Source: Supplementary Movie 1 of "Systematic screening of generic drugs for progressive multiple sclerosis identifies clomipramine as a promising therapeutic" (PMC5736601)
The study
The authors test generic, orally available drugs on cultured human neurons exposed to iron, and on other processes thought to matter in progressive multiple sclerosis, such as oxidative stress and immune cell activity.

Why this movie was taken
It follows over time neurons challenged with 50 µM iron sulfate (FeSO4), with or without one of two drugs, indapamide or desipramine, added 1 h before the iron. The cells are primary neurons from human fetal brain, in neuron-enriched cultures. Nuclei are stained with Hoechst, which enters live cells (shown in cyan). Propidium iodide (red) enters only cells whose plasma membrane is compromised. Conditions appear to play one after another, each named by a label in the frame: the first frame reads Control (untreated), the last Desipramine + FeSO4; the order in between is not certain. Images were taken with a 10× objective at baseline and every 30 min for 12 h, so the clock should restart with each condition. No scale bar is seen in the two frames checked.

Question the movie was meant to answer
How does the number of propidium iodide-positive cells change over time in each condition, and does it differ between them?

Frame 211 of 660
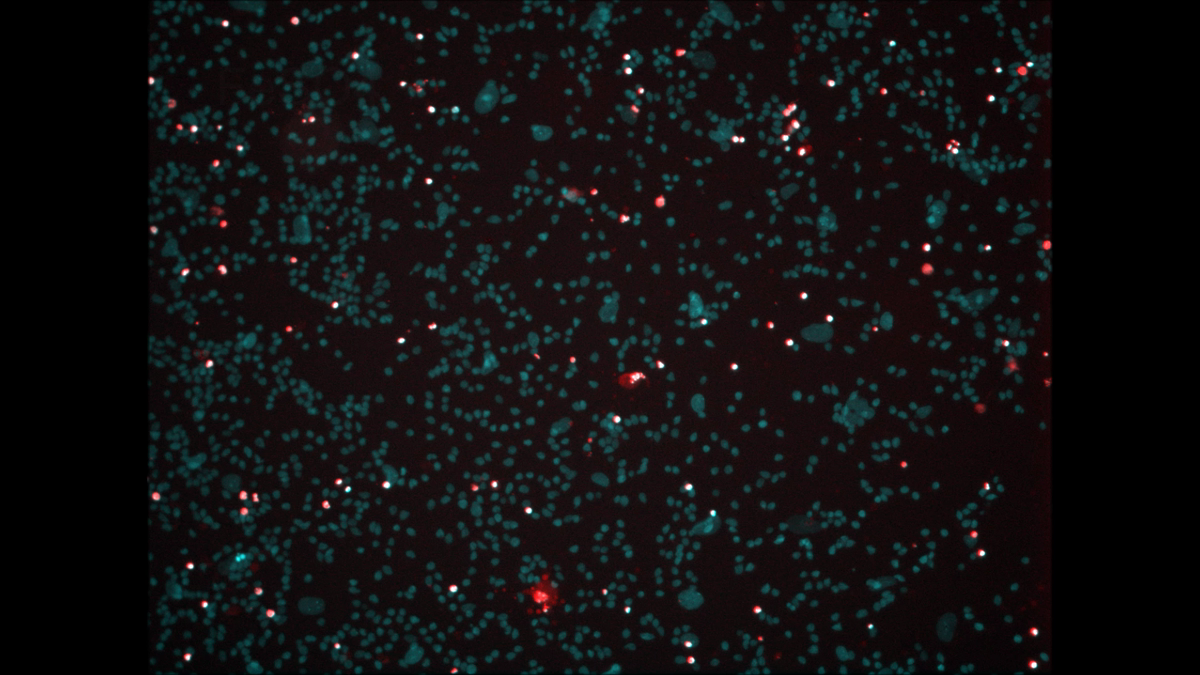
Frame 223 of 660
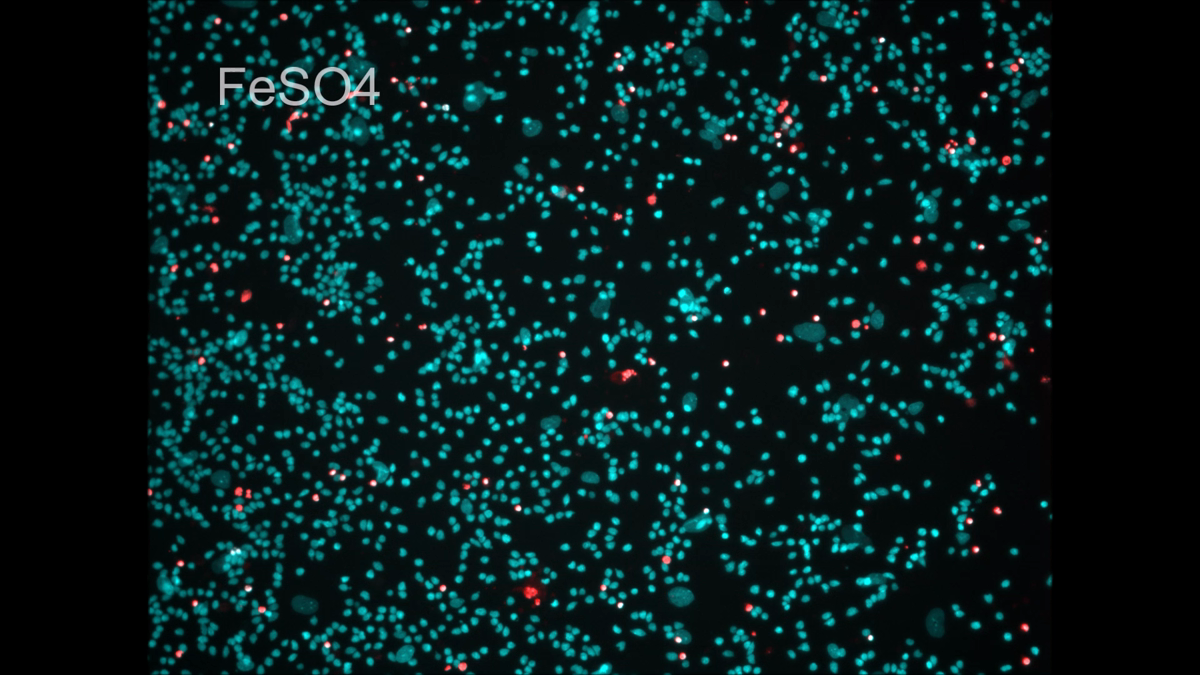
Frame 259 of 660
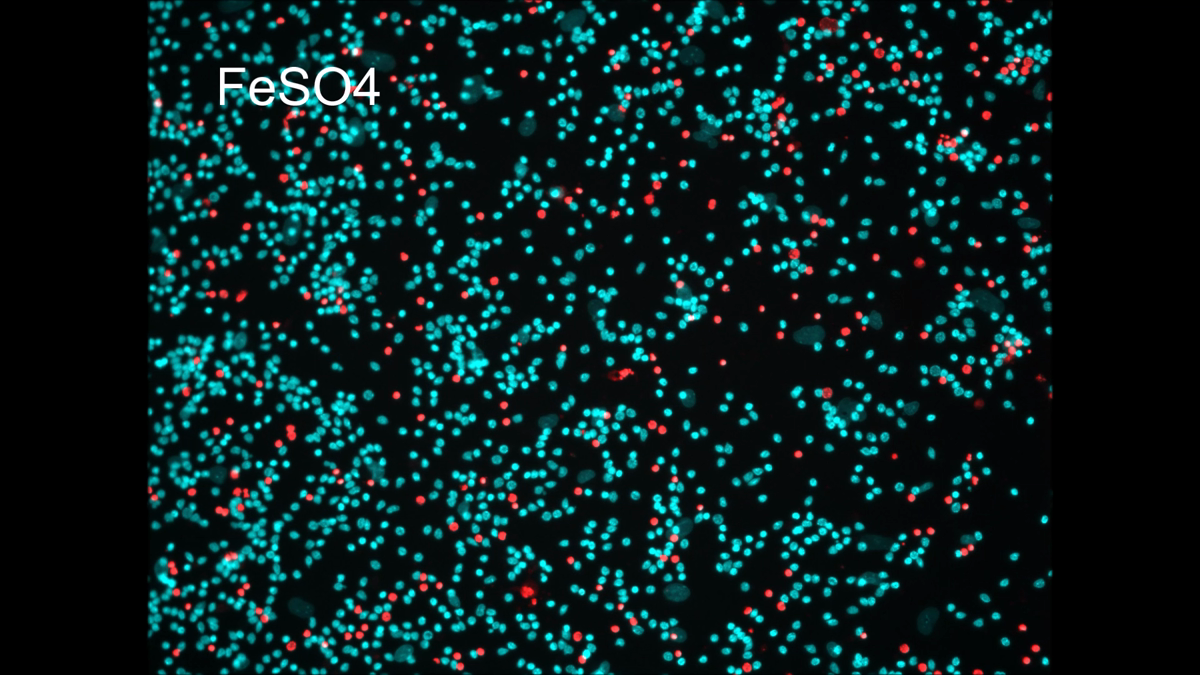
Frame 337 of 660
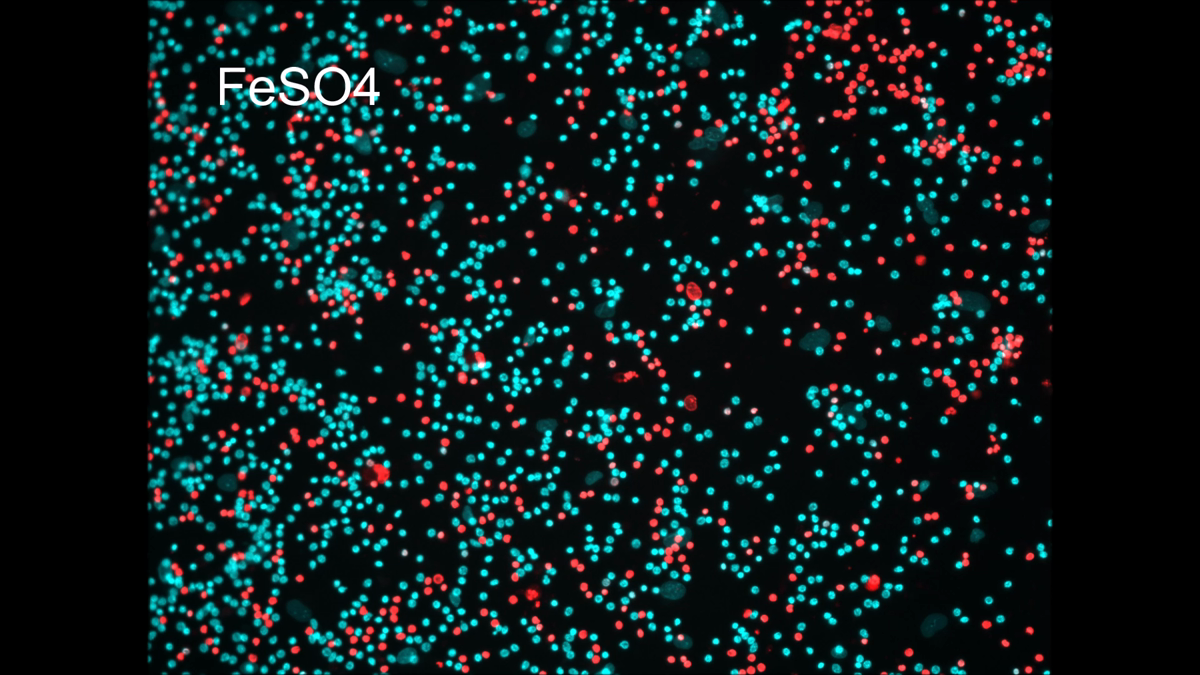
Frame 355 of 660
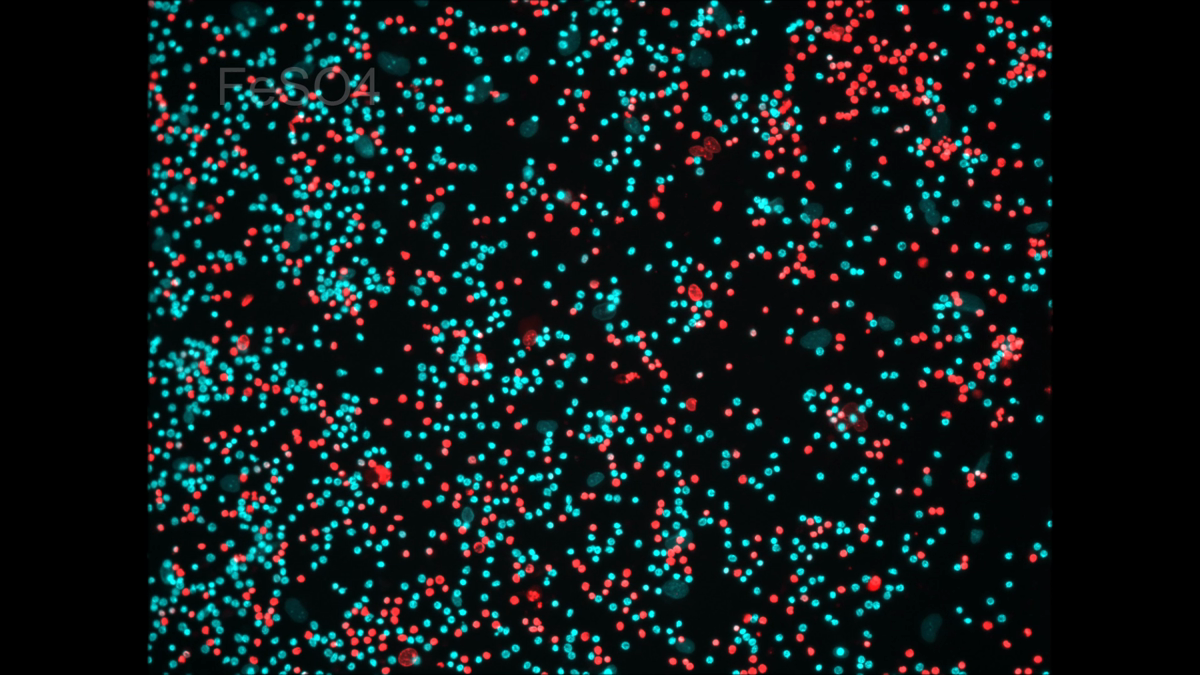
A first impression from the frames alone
One neuronal patch dies almost completely while equally dense areas stay largely sealed. Seen: in the upper-right patch the positive share goes from about a quarter at 4 h to about nine tenths at 10.5 h, filling in cell by cell, while dense left-hand areas stay mostly sealed until late. The patch does not clearly expand after that. A uniform dose and independent thresholds would predict scattered loss. Inference: ferroptosis passing between contacting membranes, a local loss of support cells, or a local difference in iron or medium. Spread is known in other cells but is not shown here.

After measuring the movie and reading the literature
Iron kills one patch of neurons first
In one field of iron-treated human neurons, 52 of 60 neurons in one patch lost membrane integrity within 12 hours, while equally crowded areas lost about a third; what made the patch different is untested.

What made the patch die cannot be tested here: there is one field, images every 30 min, and no glial marker, lipid reporter or inhibitor. What can be counted is where and when neurons became permeable.

In the iron-only segment, 52 of 60 initially sealed neurons in one patch at the top edge became permeable within 12 h, against 34% of 1,349 outside it. Shuffling fates over the same positions, and searching every shuffle for its worst spot, never gave so extreme a patch in 999 tries. Well-tracked nuclei alone agree: 27 of 31 against 319 of 997. Crowding is not the reason: 469 equally or more crowded, overlapping neighbourhoods lost at most 45%. The patch looked ordinary beforehand and filled over hours, its core 84% permeable at 10.5 h and 91% at 12 h.

Did death spread? Inside the patch, rupture times were not ordered by neighbourhood or by distance, and simulations show a single radial front would probably have been caught. Many short hops could be missed. Against my reading, neighbouring deaths are in excess in both iron fields, and in the first their timing is slightly closer than chance (p 0.03-0.04). The timing excess is not significant inside the patch, outside it, or in the second field.

One large, probably glial nucleus in the patch ruptured at 3.5 h, when only 7 of 59 neurons had gone since 1.5 h. In the next 2 h, 5 of its 8 nearest neurons ruptured, where the field predicts 0.5. Against the rest of the same patch this is marginal (5/8 versus 11/44, p=0.049), and it was chosen afterwards. At six other large nuclei, 1 of 33 near neurons followed, fewer than the 2.5 expected.

A near-complete patch repeats in 0 of 1 other iron fields; that field has a broad gradient and short-range pairing. The same corner is not special in the other fields.

The paper plots percentages per well and reports no pattern in what I read. Clustered ferroptosis between touching HeLa cells is the nearest known result; ferroptosis itself is not shown here. My reading: one real focal patch, with a shared local cause somewhat more likely than support-cell loss or spread between cells, and the mechanism open.

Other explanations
(1) Spread between touching cells, about 22%. FOR: dead pairs under 20 px exceed local shuffles in the first iron field (p 0.004 and <0.002), with timing excess (p 0.03-0.04), and in the second (p 0.01 and 0.002); patch 93 pairs vs 77-82, p 0.003-0.01. Neurons near early PI cells die slightly more: 0.40-0.41 within 40 px vs 0.32-0.34 beyond; second field 0.34 within 20 px vs 0.21 at 40-80 px. AGAINST: timing excess is not significant in the patch (15 vs 13-14, p 0.29-0.38), outside it (p 0.08-0.10) or in the second field (p 0.18-0.36). Small-scale patchiness would give the same pairs. A single front at 5.5 µm/min would cross in one or two intervals if a pixel is near 1 µm (inferred); filling took hours.

(2) Loss of a support cell, about 22%. FOR: a large pale nucleus, probably glial (no marker), turned red at 3.5 h; in the next 2 h 5 of 8 neurons within 30 px ruptured (0.5 expected from the field; 1 of 9 in the 2 h before) and 10 of 23 within 60 px (1.45 expected; 3 of 26 before). Before it, only 7 of 59 patch neurons had ruptured since 1.5 h, 12% against 7.7% in the rest of the field. AGAINST: against the rest of the patch the excess is marginal (5/8 vs 11/44, one-sided p=0.049; 10/23 vs 6/30, p=0.06) and the event was picked afterwards. The six other large nuclei gave 1 of 33 within 30 px (2.5 expected) and 10 of 108 within 60 px (7.9 expected). The second iron field is uninformative: three late candidates, four neurons.

(3) Fixed corner or imaging artefact, about 5%. That box lost 16% in its control, 7% and 2% with drugs, 24% in the second iron field. Site in the well is unknown.

(4) Chance under independent death, about 1%.

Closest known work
Nearest opened: PMC11947162 (passages), ferroptosis passing between touching HeLa cells, needing contact and extracellular iron, with dead cells clustered. Same: clustered death in an iron-dependent setting. Differs: targeted induction, lipid reporter, inhibitors and timed order, all absent here.

PMC11639682 (passages): ferroptotic waves, 5.5 µm/min over at least 5 mm, erastin-treated RPE cells. Differs: here no front, slow, local.

PMC10840184 (passages): microglial ferroptotic stress kills neurons through astrocytes. Differs: medium transfer, not patches.

Not opened, listings only: reviews PMC13503882, PMC13440254, PMC12838113; PMC5292780.

Left as new: one measured focal patch in iron-treated primary human neurons, independent of density. That it is ferroptosis is not shown.

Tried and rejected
Density as cause: no trend. Glial rupture as a general rule: 1 of 33 near neurons at six other events against 2.5 expected. Single ordered front: not found. Gradient or tracking gaps as the cause: rejected. Patches flagged at first in Movie 1's indapamide field and Movie 2's control and clomipramine fields were mostly the text label. Residual clustering outside the patch: no second hot spot (scan 0.58, null 99th percentile 0.60), only 0-15 px pairing, z=2.6.

